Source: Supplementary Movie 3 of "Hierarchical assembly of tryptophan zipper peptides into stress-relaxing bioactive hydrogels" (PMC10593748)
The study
The authors design a short synthetic peptide that forms a hydrogel, test its physical properties, and compare it with Matrigel as a 3D culture matrix for cells and human intestinal organoids.

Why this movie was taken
It is one of four films (Matrigel, pure Trpzip, Trpzip with low laminin, Trpzip with high laminin) of a forskolin assay, which uses organoid size to assess CFTR channel response and epithelial polarity. This one is the pure Trpzip condition. The organoids come from rectal biopsies of people with cystic fibrosis, homozygous for DF508-CFTR. The methods say that after 6–7 days of culture, organoids were reseeded in small Matrigel droplets and given forskolin (5 µM) with the CFTR modulator Trikafta. Single greyscale brightfield panel; no fluorescent marker is shown in this file. One image every 10 min for 90 min; printed clock (h:min) 00:00 to 01:30. Exact time of drug addition relative to the clock is not stated. Scale bar 200 µm.

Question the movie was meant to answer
Does the size or shape of the organoids change during the 90 min of drug treatment, and if so how?

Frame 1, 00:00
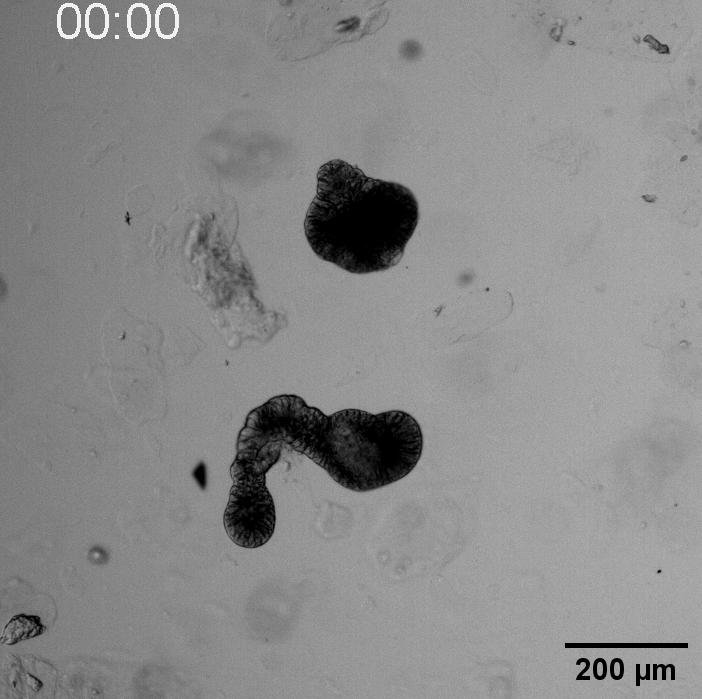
Two rectal organoids from people homozygous for DF508-CFTR, grown in pure Trpzip and then reseeded in Matrigel according to the methods, are closed epithelia whose tall cells normally point their apical membranes toward an internal lumen. CFTR, an anion channel, works at that apical surface. Forskolin raises cAMP, PKA phosphorylates CFTR, and chloride and bicarbonate leave the cells with water following, so a sealed apical-in organoid should inflate. DF508-CFTR misfolds and is mostly degraded before reaching the membrane; in other work, Trikafta's correctors bring more of it to the surface and its potentiator holds it open. Swelling therefore tests rescued channels, inward-facing polarity and a tight epithelium together, whereas apical-out cells would secrete into the gel.

At this point the epithelium is thick and unstretched. Radial cell borders line the rims, as expected of columnar cells, and neither organoid shows a wide, clear lumen. One is a compact, lobed body about 180 µm across; the other is a bent tube joining two bulbs, probably crypt-like budding. Their dark cores fit tall cells stacked in the light path, perhaps with mucus or shed cells in a narrow lumen. Such low luminal volume fits weak CFTR secretion, but brightfield cannot show polarity directly, and drug may already be present.

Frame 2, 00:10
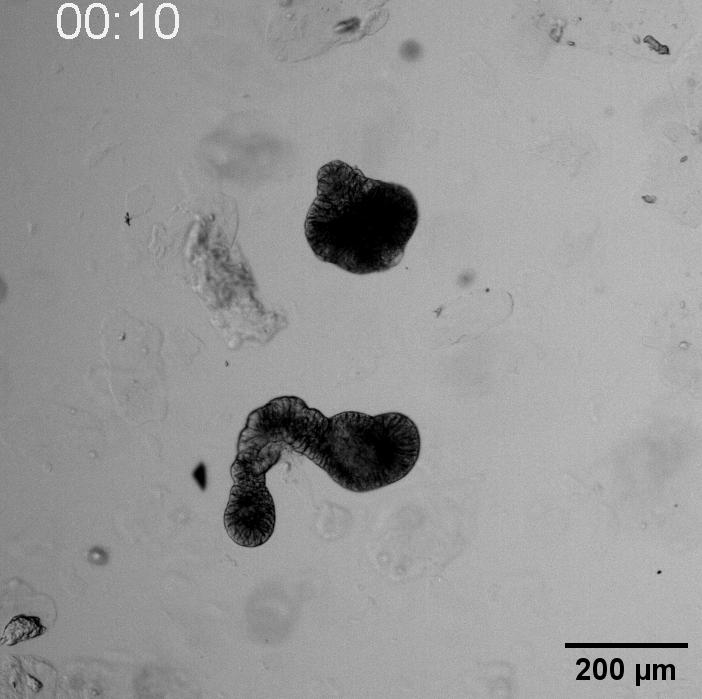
Neither organoid has inflated over these 10 minutes, so any fluid secreted into the lumen has not stretched the epithelium. The compact organoid nearly keeps its outline, and in the bent one the columnar cells remain tall, with radial borders still sharp along the rim and no clear lumen opening in either bulb. The bent organoid instead begins to shrink: the larger bulb's free end draws in by about 4–5 µm while nearby gel debris moves less than 1 µm, and the organoid's projected area falls by nearly 3%. That is opposite to swelling, and could be fluid loss from the lumen or cells, actomyosin-driven shortening of the wall, or a small tilt; one step cannot tell whether it answers the drug.

An early lag could hide swelling, because net anion and water transport must accumulate before a thick wall visibly stretches. It is not obligatory, though: in the matching Matrigel and high-laminin films several organoids already enlarge in their first 10 minutes. Little rescued DF508-CFTR at the membrane, apical-out polarity, leakage, or different drug timing remain possible.

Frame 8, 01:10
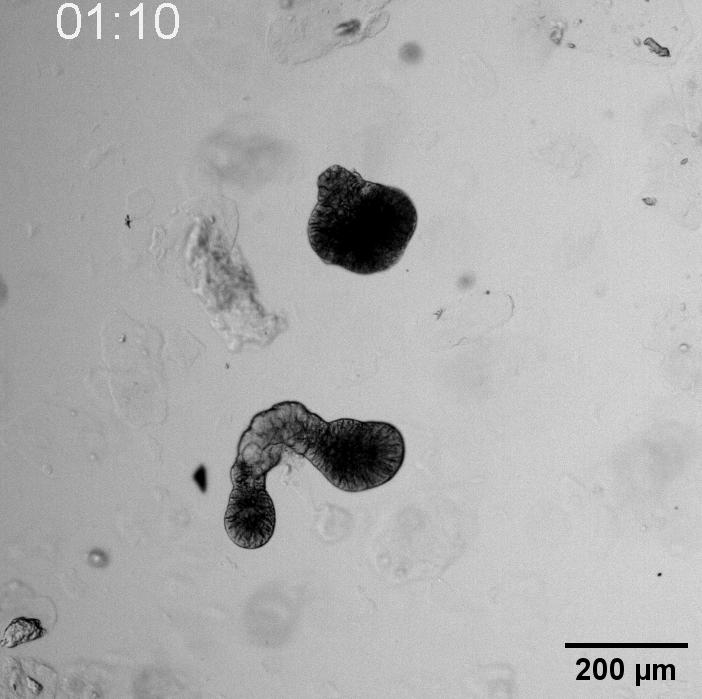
Over this hour the epithelium compacts where inward CFTR secretion would inflate it. The larger bulb's free end retracts about 25 µm, so the inward movement at 00:10 was the start of real shortening. Its notch shallows and its greyer centre darkens as tall cells still radiate to the rim, suggesting that the wall has closed around a narrower lumen. The compact organoid rounds, loses the pale pocket at its edge and about 7% of its projected area, while the smaller bulb barely changes. Cells in the bend lose their radial pattern and turn steadily more transparent, beyond what brighter illumination explains; they may be flattening, swelling or failing.

Apical-out cells would probably shrink the organoid by moving salt and water into the gel; in other work, forskolin shrinks apical-out pancreatic organoids and a CFTR inhibitor abolishes this [PMC10307727]. A leaking lumen or actomyosin contraction would look similar, and tilt may contribute. In the bend, a clear round profile emerges at about 00:30, some 15 µm across, and grows to about 30 µm by 01:10. It probably marks fluid collecting locally, in a microlumen, vacuole or swollen cell, without inflating the whole organoid. Weak channel rescue alone explains absent swelling, but not shrinkage.

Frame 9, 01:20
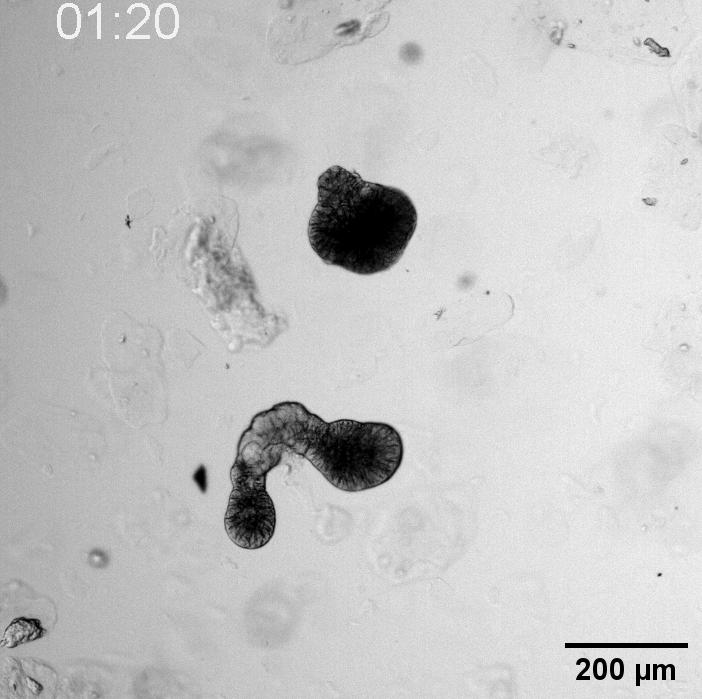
The larger bulb is still shortening, now more slowly: its free end moves in by roughly 3 µm while the gel debris beside it stays put. The bent organoid loses about 1% of its projected area in this step, against about 2% per 10 min over the preceding hour, so the compaction is easing off, although one step is near measurement error. Its tall cells remain in radial order around a dark core, with no sign of the bulb wall breaking up or a lumen opening. The smaller bulb holds its outline, and the compact organoid loses about 1% of its area, in line with its own slow decline.

A slow decline that tapers fits continued fluid loss approaching a limit, whether by outward secretion from apical-out cells or leakage, better than one brief contraction. Sustained actomyosin tension could look the same. The round profile in the bend is still just over 30 µm wide, and its rim edges outward by a micrometre or two, so slow local filling probably continues there. Any rescued CFTR still produces no visible inward swelling of the organoid.

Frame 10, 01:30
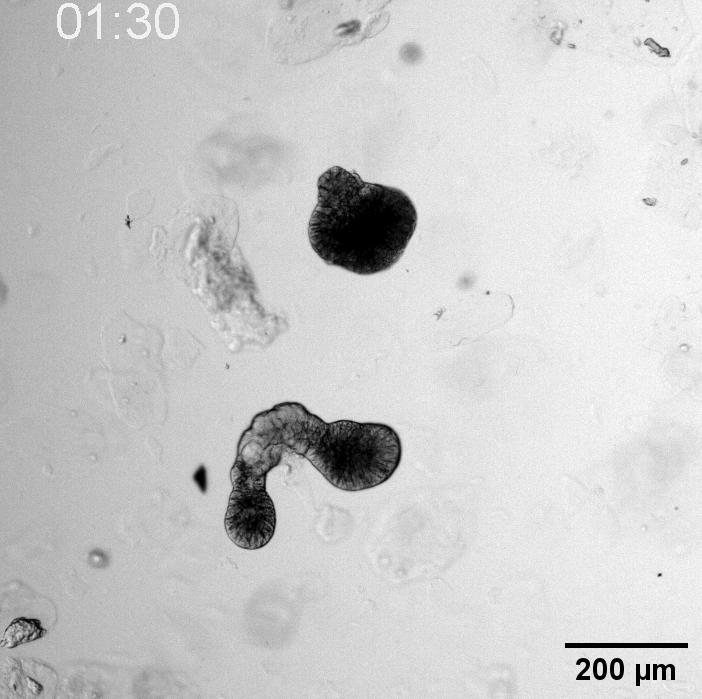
The larger bulb ends the film still shortening, but slowly. Its free end moves in by another 2–3 µm while nearby debris stays fixed, and the bent organoid loses about 1% of its area, steps close to measurement error but in the same direction as before. Its tall cells stay in radial order around the dark core, so the bulb appears to compact gradually without breaking up. The smaller bulb holds its outline and the compact organoid loses nearly another 1% of its area. The round profile in the bend is now about 33 µm across, still enlarging slightly, as expected if fluid is collecting locally.

Over 90 min neither organoid inflates: the larger bulb's end has retracted about 34 µm, and projected area has fallen about 16% in the bent organoid and 10% in the compact one. A sealed, apical-in epithelium with well-rescued CFTR should have swollen, so at least one of those conditions probably fails. Outward secretion from apical-out cells would explain both the shrinkage and the lack of swelling, but leakage or sustained contraction remains possible. An apical marker and a CFTR inhibitor would help separate these.

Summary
In a sealed, apical-in organoid, forskolin should raise cAMP, open rescued DF508-CFTR, and drive chloride, bicarbonate and water into the lumen, stretching the wall. At 00:00–00:10 these two rectal organoids are thick epithelia of tall, radially arranged cells with no wide, clear lumen, and the larger bulb of the bent organoid already retracts its free end by about 4–5 µm. By 01:10 the end has moved in about 25 µm more, the notch has shallowed and the greyer centre has darkened. It shortens by another 2–3 µm in each step to 01:30, for a total of about 34 µm, and the shrinkage slows with time. Projected area falls about 16% in the bent organoid and 10% in the compact one, which also rounds; the smaller bulb barely changes. The outlines stay continuous, but the bend loses its radial cell pattern and clears, so brightfield cannot show that every cell is healthy. The compaction is as expected if apical-out cells secrete into the gel, though leakage or actomyosin contraction could do the same.

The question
Yes, size and shape change, but by shrinkage rather than swelling. Comparing 00:00 with 01:10 shows it best: the larger bulb shortens, loses its notch and darkens, and the compact organoid rounds and loses about 8% of its area. The frames at 01:20 and 01:30 show both changes continuing slowly.

The companion films place this in context. Several Matrigel organoids grow to two or three times their projected area, although a few later collapse, and two high-laminin organoids swell clearly while a small dense one does not. Both low-laminin organoids shrink, by about 16% and 23%. If donor and drug were matched, the treatment can drive inward swelling, so failed CFTR rescue alone is a weaker explanation here. The authors read the lack of swelling as apical-out polarity; in other work, forskolin shrinks apical-out pancreatic organoids and a CFTR inhibitor abolishes this [PMC10307727]. The cause is still inferred: this film shows two organoids, without an untreated control or a polarity marker, drug timing is uncertain, and tilt could contribute.

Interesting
First, the bend and the larger bulb change in opposite ways. The bend turns steadily more transparent and loses its radial pattern while the bulb's centre darkens. Luminal fluid moving from bulb to bend is not well supported, because the bend's projected area falls by about 5%; its cells may instead have flattened, swollen or begun to fail. A low-laminin organoid clears even more strongly while it shrinks. I am fairly sure of the change and unsure of the cause; 3D imaging with membrane and viability dyes and luminal dextran would test it.

Second, a round, clear profile emerges in the bend at about 00:30 and grows from some 15 µm to about 33 µm by 01:30, while the organoid around it shrinks. A similar circle grows in a low-laminin organoid. It could be a trapped microlumen, a vacuole or a swollen cell. Its growth is clear, its identity is not; ezrin, ZO-1 and viability staining would help.

Third, the two bulbs of one organoid respond differently. They may differ in polarity, cell type or starting luminal volume. Confidence is moderate, since tilt could contribute. Regional volume tracking, followed by apical and cell-type staining with and without a CFTR inhibitor, would test this.

